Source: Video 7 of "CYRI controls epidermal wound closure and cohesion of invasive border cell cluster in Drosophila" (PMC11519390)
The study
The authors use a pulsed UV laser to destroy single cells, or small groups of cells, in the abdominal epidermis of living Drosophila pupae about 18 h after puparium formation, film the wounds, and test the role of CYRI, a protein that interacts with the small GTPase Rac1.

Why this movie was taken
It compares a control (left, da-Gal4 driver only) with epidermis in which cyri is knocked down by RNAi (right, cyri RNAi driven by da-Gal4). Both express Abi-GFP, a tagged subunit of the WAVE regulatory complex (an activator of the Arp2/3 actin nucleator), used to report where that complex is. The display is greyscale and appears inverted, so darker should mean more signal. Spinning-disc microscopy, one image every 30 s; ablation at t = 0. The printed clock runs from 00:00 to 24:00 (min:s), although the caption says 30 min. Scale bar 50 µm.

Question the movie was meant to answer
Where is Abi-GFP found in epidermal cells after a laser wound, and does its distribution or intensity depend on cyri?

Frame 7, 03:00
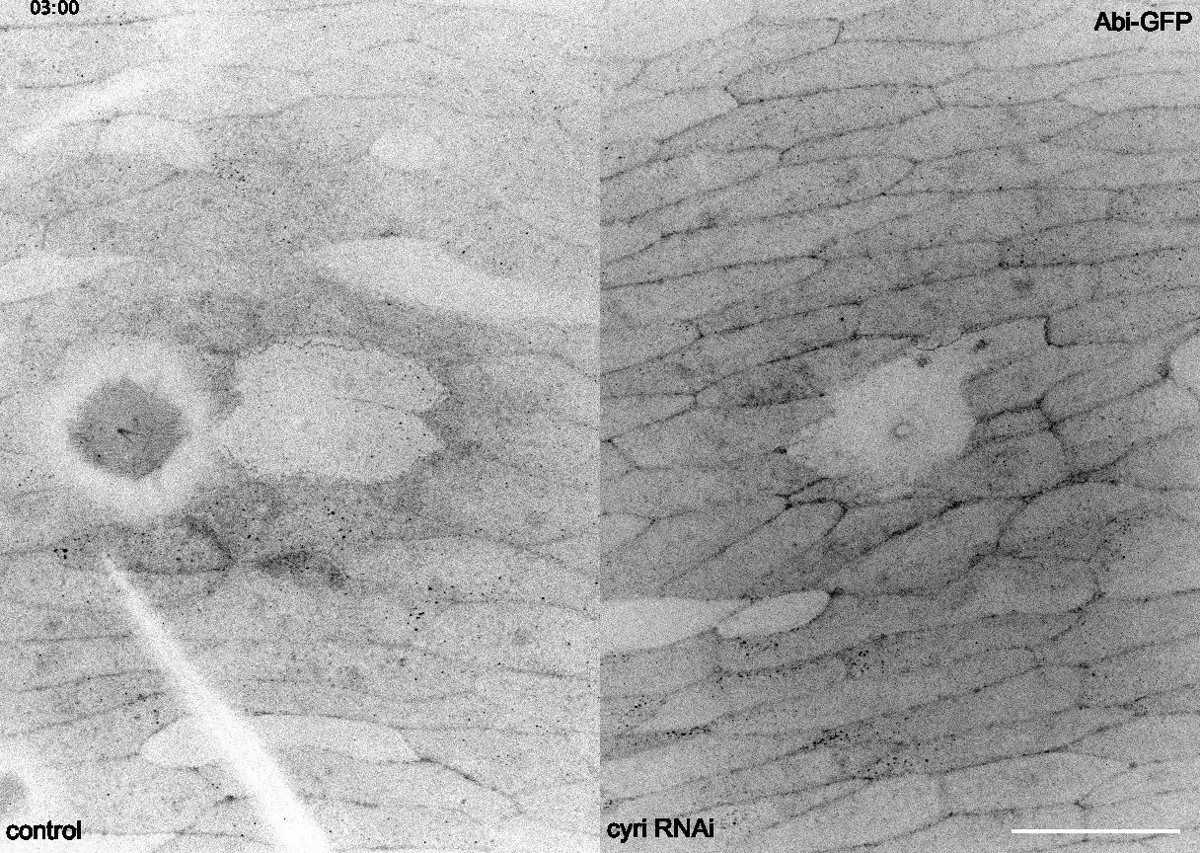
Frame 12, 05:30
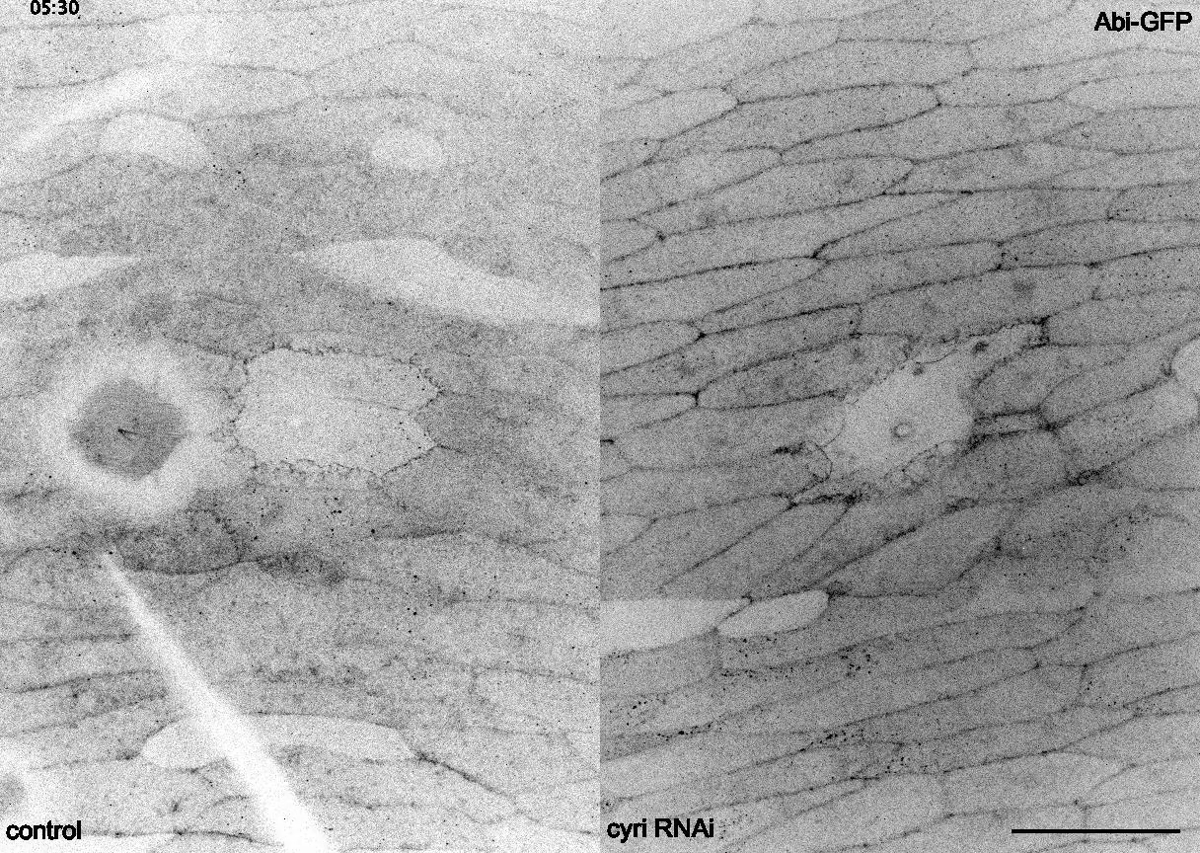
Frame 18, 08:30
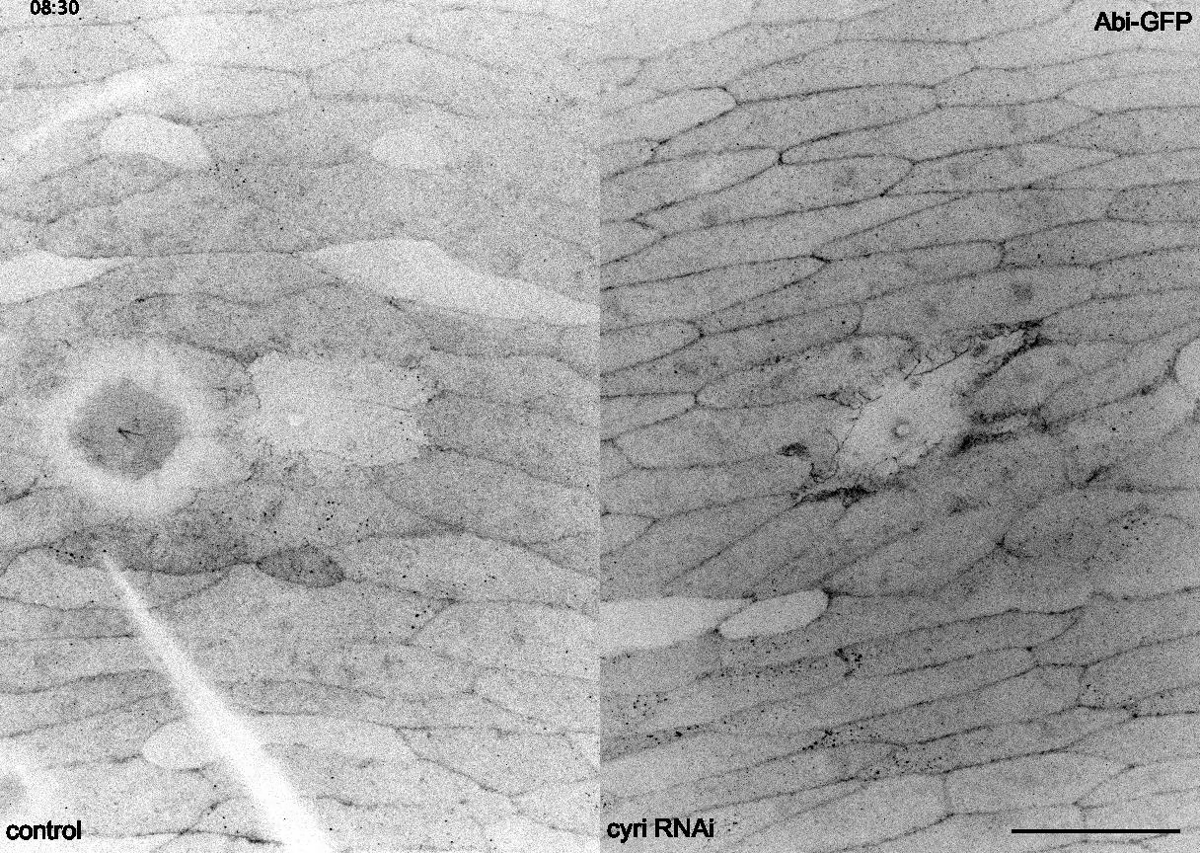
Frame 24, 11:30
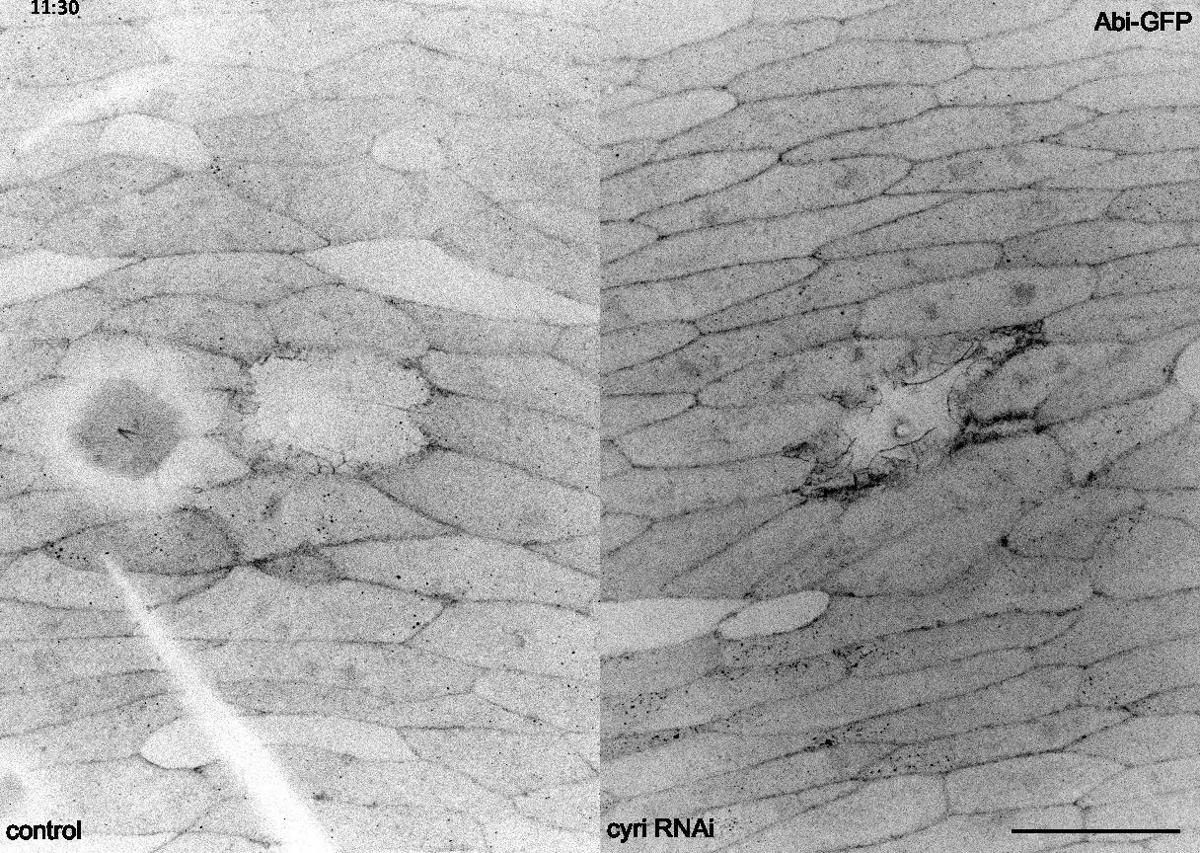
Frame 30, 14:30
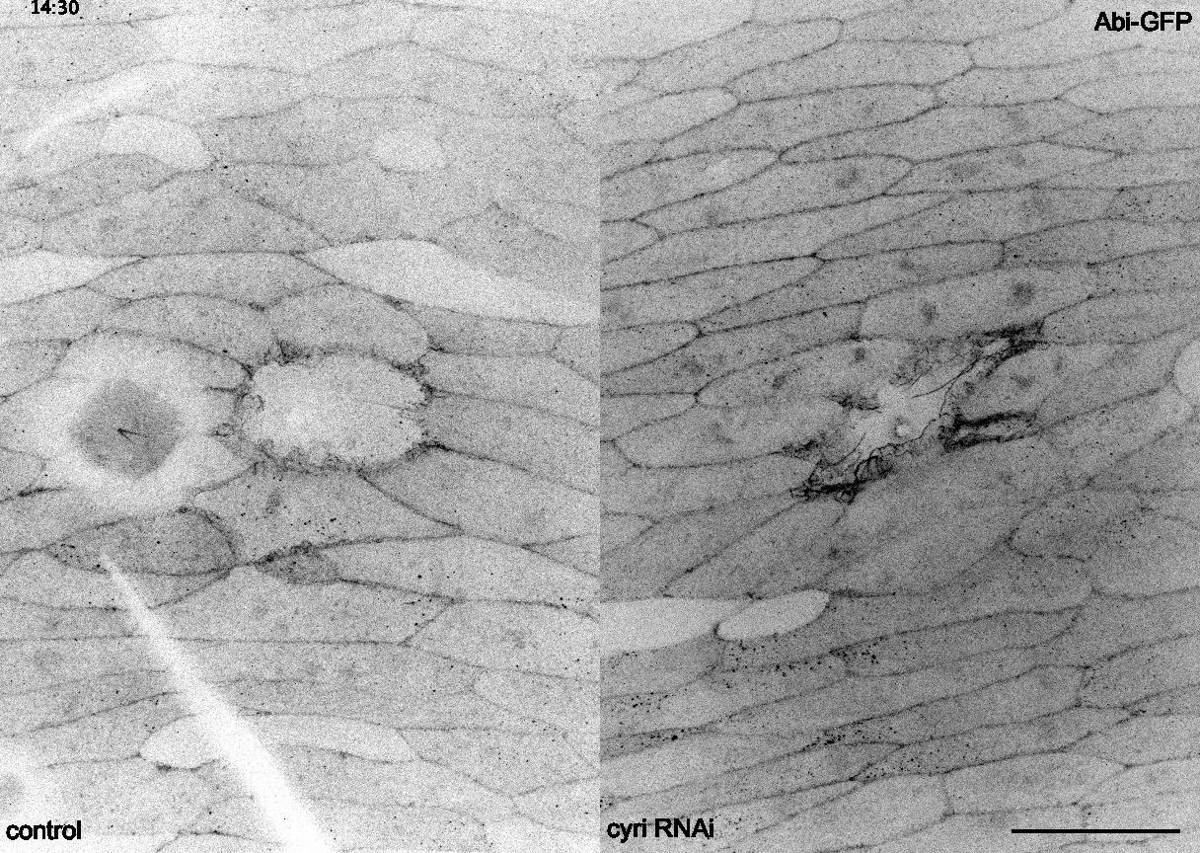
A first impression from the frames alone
Borders beside the cyri RNAi wound break up and vanish, as if neighbours fuse into a multinucleate cell. Seen: at least one border that is sharp at 03:00 frays and is gone by about 08:00. Others fade by 11:30-14:30, while intact borders one or two cells away stay sharp. Grey levels on the two sides become equal, and several dark, nucleus-like patches then lie in one territory. Known: wound-induced syncytia form in Drosophila larval epidermis and pupal notum. Inference: fusion also happens in the pupal abdomen within about 10 min. Excess Rac1-WAVE-Arp2/3 activity after CYRI loss could promote it, since branched actin drives membrane merger in other fusion systems. I do not see a matching loss among the control's immediate neighbours, but this is one wound per genotype.

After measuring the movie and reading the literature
Cell borders beside a fly wound fade out
After a laser wound in fly skin depleted of CYRI, 3 of 11 tracked cell borders lost their Abi-GFP line and did not regain it by 24 minutes, but no membrane, nuclear or mixing marker was used and a second CYRI-depleted wound kept all 7 tracked borders, so cell fusion is not shown.

What cannot be tested comes first. Cell fusion needs a membrane or junction marker, a tracer crossing the border and a nuclear marker; this movie has only Abi-GFP. The available proxy, the brightness step across a border, turned out too weak: paths through cell interiors give steps as large as 9.5 grey levels.

What is seen: when a cell is destroyed in the cyri RNAi sheet, 3 of 11 tracked borders between surrounding cells lose their Abi-GFP line. One is clear. It brightens at 2-3 min, breaks into puncta at 5:30-8:00, leaves a thin trace and is gone by about 16 min. Its contrast falls from 42-50 to 7, the level inside cells, and its right half from 31 to 7; its left end only fades, from 28 to 14. Of the other two, one is near the noise and one is judged mainly by eye. Eight borders persist, including all those tracked above the wound, so bleaching and whole-field defocus are not the cause.

Fading by itself is common here and usually temporary. All 7 control borders dip and recover. Around a second cyri RNAi wound, filmed with the Rac sensor in Video 6, all 7 tracked borders dip at 10-20 min and none is lost by 30 min. In cyri delta2 (Video 4) one Lifeact border sinks into the null range and returns. These are other reporters, so they do not exclude a real loss in Video 7.

The best reading is that Abi-GFP leaves, or tilts out of focus from, borders that still exist as cells spread. Intact membranes are inferred. Against it, the clear border does not return by 24 min, and the 30-min panel of Fig. 5J still lacks it. Fusion at that one border remains possible: its fraying resembles border breakdown in the pupal notum, some of it within 10 min. Against fusion, the two cells' brightness diverges afterwards, although thinning could explain this. The 'several nuclei' are unreliable, since an unwounded cell already has two such patches. The 'equal grey levels' hold only at the right half of one border, where the initial step was within the interior range.

The passages read do not report this, and Fig. 5K plots only maximum intensity. One wound per genotype, with a contrary Video 6, supports no claim about CYRI. Wound-induced fusion is already known in fly larva, notum and adult; what would be new is only an abdominal case, unproven.

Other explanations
1) Fusion of wound-edge cell A with B across AB/AB2: about 25-30%, 1 of 11 borders. For: puncta, thin trace, nothing, as in notum border breakdown; lasting loss; smooth rounded edge of cell D. Against: A and B centres diverge after the line is nearly gone (131 to 127 against a steady 137), though thickness may explain it; ABlow stays partly visible with a step; 0 of 7 in V6. Mixing not testable.
2) Fusion across all three fading borders: below 5%. Against: sharp edge at R1 by eye, BF step mostly beyond null.
3) Out-of-focus or overlapping lateral membranes as sole cause: about 20% (inside the 65%). For: cells spread; a published account of protrusions lying on top of neighbours in this tissue. Against: adjoining borders stay sharp and one B/D path strengthens. No z-stack.
4) Adherens-junction loss without fusion: about 10% (inside the 65%). For: beta-catenin falls at lateral junctions of larval wound-edge cells (PMC6826034, abstract only). No junction marker.
5) A CYRI-specific effect: not testable here. 1 of 1 Abi-GFP knockdown wounds shows loss and 0 of 1 control, but 0 of 1 MBT-GFP knockdown wounds does, and wound shapes differ.
6) Splice, bleaching, whole-field defocus: excluded.

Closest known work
Nearest opened: PMC13597085 (passages), wound-induced syncytia in the pupal notum. Same: laser wound, pupal epithelium, gradual border breakdown in the first rows, some within 10 min. Differs: diploid notum; p120ctn, E-cadherin, nuclei and cytoplasmic GFP prove fusion; mixing precedes border breakdown by more than 10 min. Left as new: only a possible abdominal case at one border, unproven.
PMC9076686 (opened at passages): same lab's abdomen wound model; no epidermal cell fusion passage found.
PMC3314956 (opened at passages): migrating larval epidermal cells; protrusions lie on top of neighbours; no fusion passage found.
Not opened, abstracts only: PMC479041 (larval wound-edge epidermal cells fuse after puncture, hours); PMC7860123 (adult fusion and endoreplication); PMC6826034 (beta-catenin loss at larval wound-edge junctions); PMC5047678 (Kette, a WAVE-complex member, in myoblast junction dissolution).

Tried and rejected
Brightness steps as a mixing test: run, then downgraded, because border-free interior paths give steps up to -9.5. My earlier use of AB and R1 step sizes as proof of separate cells is withdrawn. Dark patches as nuclei: rejected. Permanent loss in V6: measured, 0 of 7; the border above and right that looked faint ends at 29 after 17. V3 contrast: nulls failed, by eye only. V4 path 'low' never exceeded null; V4 'upL' shows no fall at first (16 to 20-41). V7 paths 'lowleft' and the first R1 path were misplaced or too weak. Region medians: dominated by cell thinning and a light gradient.

